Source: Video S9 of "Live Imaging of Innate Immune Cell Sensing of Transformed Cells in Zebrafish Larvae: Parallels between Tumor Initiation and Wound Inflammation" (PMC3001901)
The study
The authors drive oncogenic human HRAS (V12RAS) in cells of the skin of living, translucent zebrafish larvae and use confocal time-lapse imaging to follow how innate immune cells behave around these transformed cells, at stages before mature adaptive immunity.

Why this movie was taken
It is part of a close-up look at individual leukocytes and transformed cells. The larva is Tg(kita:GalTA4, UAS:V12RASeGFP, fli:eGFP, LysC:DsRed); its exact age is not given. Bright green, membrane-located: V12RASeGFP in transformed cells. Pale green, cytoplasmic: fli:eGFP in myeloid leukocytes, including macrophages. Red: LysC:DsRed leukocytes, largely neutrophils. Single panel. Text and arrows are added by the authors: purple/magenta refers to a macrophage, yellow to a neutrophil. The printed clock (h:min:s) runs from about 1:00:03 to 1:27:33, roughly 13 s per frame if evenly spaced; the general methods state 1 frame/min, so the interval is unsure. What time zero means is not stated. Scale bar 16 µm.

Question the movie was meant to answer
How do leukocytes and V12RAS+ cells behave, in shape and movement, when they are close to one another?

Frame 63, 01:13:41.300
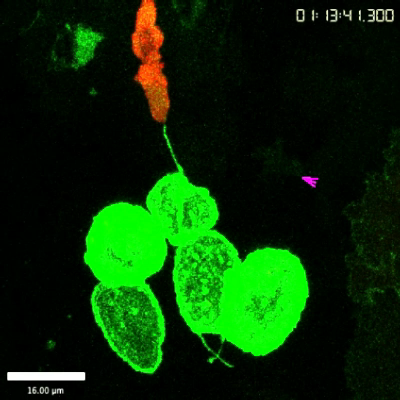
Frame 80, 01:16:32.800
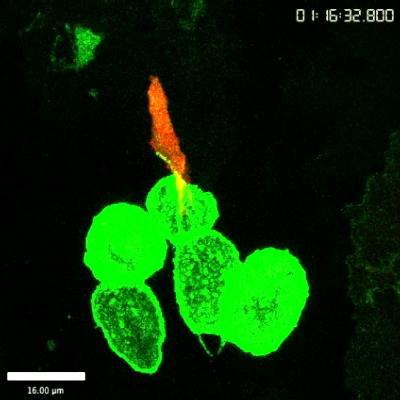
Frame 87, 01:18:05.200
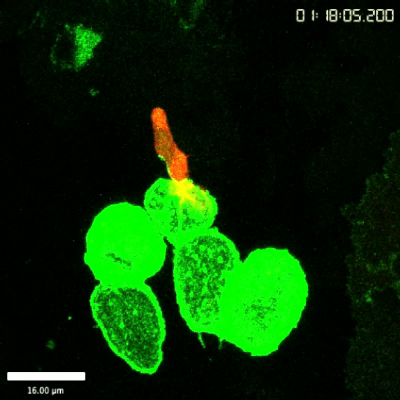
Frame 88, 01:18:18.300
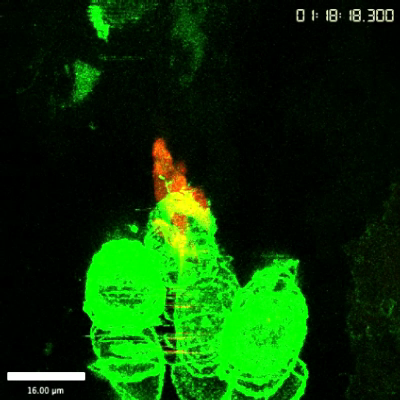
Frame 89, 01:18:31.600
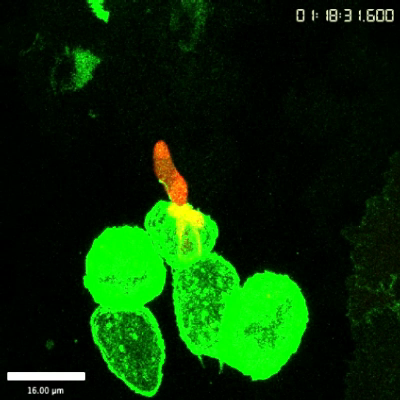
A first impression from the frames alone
Stalled neutrophil reverses polarity and crawls back along its own tether. Seen: after the thread reaches about 10 µm, the tail stalls for roughly 5 min while the body thickens. The former tail then narrows and sends an extension beside the thread to its base, and the old front retracts. The thread slackens and kinks against the flank, so it did not haul the cell in. Inference: the thread could act as a guide or as a local adhesive or signalling cue at the rear that flips polarity. A soluble cue shared with the converging macrophage, or a spontaneous reversal, remains possible.

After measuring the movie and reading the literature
Neutrophil turns and crawls back past its tether
In the one event filmed, a neutrophil leaving a cancer-like skin cell, still joined to it by a thin thread, stopped, grew a new front from its tail and crawled back past the thread far faster than the thread shortened, so the thread did not simply reel it in; whether the thread made it turn was not tested.

What could not be tested comes first: nothing here cuts the thread, reports a signal or samples enough departures, so the cause of the turn is open. The evidence is one event.

In that event a neutrophil leaves the top of a clone of RAS-transformed skin cells, trailing a thread of the clone's green membrane. Its tail stops about 12 µm away for about 4.6 minutes. Meanwhile red cell body gathers toward the tail (746 to 1052 pixels in the last 50 rows). The tail retreats slowly, narrows, and sends a thin process beside the thread to its base. The old front is outside the picture until frame 67, so its stopping was not seen. Frames 68-72 are a frozen frame.

The thread did not haul the cell in. The new front covers about 17 µm in 92 s and the old front about 15 µm in 106 s, while the thread's end-to-base distance falls from 8.1 to 6.6 µm. Its end bends aside, lies on the flank while the cell slides past, and is left free. Against this reading, in frames 56-65 tail and thread shorten together, so a small early pull is not excluded.

The source paper reports the event but says the leukocyte 'appears to be dragged back' by the tether; Figure 5B is a still. What is left as new is the correction from dragging to crawling, in 1 of 1 event. Reversal from the rear is known in neutrophil-like cells in channels (PMC8595366).

Whether the thread caused the turn is unclear. Against a causal thread: the path back is the path out; a neutrophil in S10 returned after a long absence with no visible thread; the macrophage here did not retrace its own thread, and it approached the neutrophil's target, from 21.6 to 4.1 µm, in frames 60-77, which fits a shared attraction. For a causal thread: stall and plateau coincide, and two departures without a visible thread, at the bottom of this movie and in S8, were not followed by a return in view (0 of 2). Those views last only minutes. No other tethered return was found in 4 movies opened, two of which are too coarse to show one.

Verdict: observation confirmed; active return supported; thread as guide or polarity cue untested, about 15-20%. Cutting threads during the stall and comparing return rates and angles with untethered neutrophils would decide.

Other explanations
1. Thread as guide or rear cue that flips polarity (first reader's idea): about 20%. For: thread plateau and stall coincide, new process runs beside the thread; 1 of 1 tethered neutrophil returned within minutes against 0 of 2 untethered in view. Against: same path was used on the way out; S10 return without a visible thread; macrophage with a thread did not retrace it; no signal reporter.
2. Thread drags the cell back (authors' wording): about 5% for the main return, contradicted by speed mismatch and bent thread. A small pull in frames 56-65, when tail and thread shorten together, is not excluded. Straightening at 64-66 would suit a pull, but the lower 7 µm was straight throughout.
3. Thread holds the outward cell and so stalls it, the return being separate: about 10%. For: stall at constant length. Against: thread gently bowed in the stall; the last lengthening coincides with a larva movement at frame 37.
4. Contact with the macrophage triggers the turn: under 5%. Its edge was 49 to 36 µm from the neutrophil while the body thickened (frames 48-57), but 14.7 µm at frame 66 when the new front formed, and about 3 µm only at frames 75-78. Contact is thus too late; a diffusible macrophage signal is not excluded.
5. Artefact (drift, frozen frames): under 2%; distances are relative to the clone and no jump falls in frames 41-87.

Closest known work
Nearest: PMC3001901 (opened): same event, reported as dragged or drawn back along the tether. Left as new: the measurement, in this one event, that the cell crawls past a thread that bends and hardly shortens, with a front formed from the tail. 
PMC8595366 (opened, passages): neutrophil-like HL60 cells in channels reverse when a receptor is activated at the rear, more readily if slow and weakly polarised; same kind of reversal, but in vitro, light-driven, no tether. 
PMC6746390 (opened, passages): neutrophil-macrophage tethers in fungal shuttling in zebrafish; different partner, no return in the passages read. 
PMC8230032, PMC4928115 (abstracts only): load-bearing tethers of rolling neutrophils; made by the neutrophil under flow, whereas this thread comes from the transformed cell. 
PMC3736131 (abstract only): neutrophil projections reel in bacteria; opposite direction. 
PMC7226149, PMC3401556 and PMC4221567 (opened, searched by keyword): tumour inflammation, reverse migration and HRas EMT; no tethered return found in the passages.

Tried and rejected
Thread straightening as a sign of pulling: not upheld, as the lower 7 µm is straight throughout. Automated search for a thread at the bottom was contaminated by cell edges and is not used; enlarged views show no thread between the clone and the neutrophil's rear in frames 99-130 (by eye; a thread hidden by a bright cell or too faint would be missed). Thread fits at 73-80 in a check failed under overlap and were replaced by; a check at frames 88 and 96-97 is unreliable. Macrophage tracking is valid to frame 78; the values at 81-87 are a different patch at the right edge. My earlier statement that the macrophage was about 20 µm away when the body began to thicken was wrong: it was 36-49 µm away. Reversal frequency in S7 and S12 was not measured. S8 frames 24-28 show a neutrophil spreading back while still in contact, which is not a departure and return.

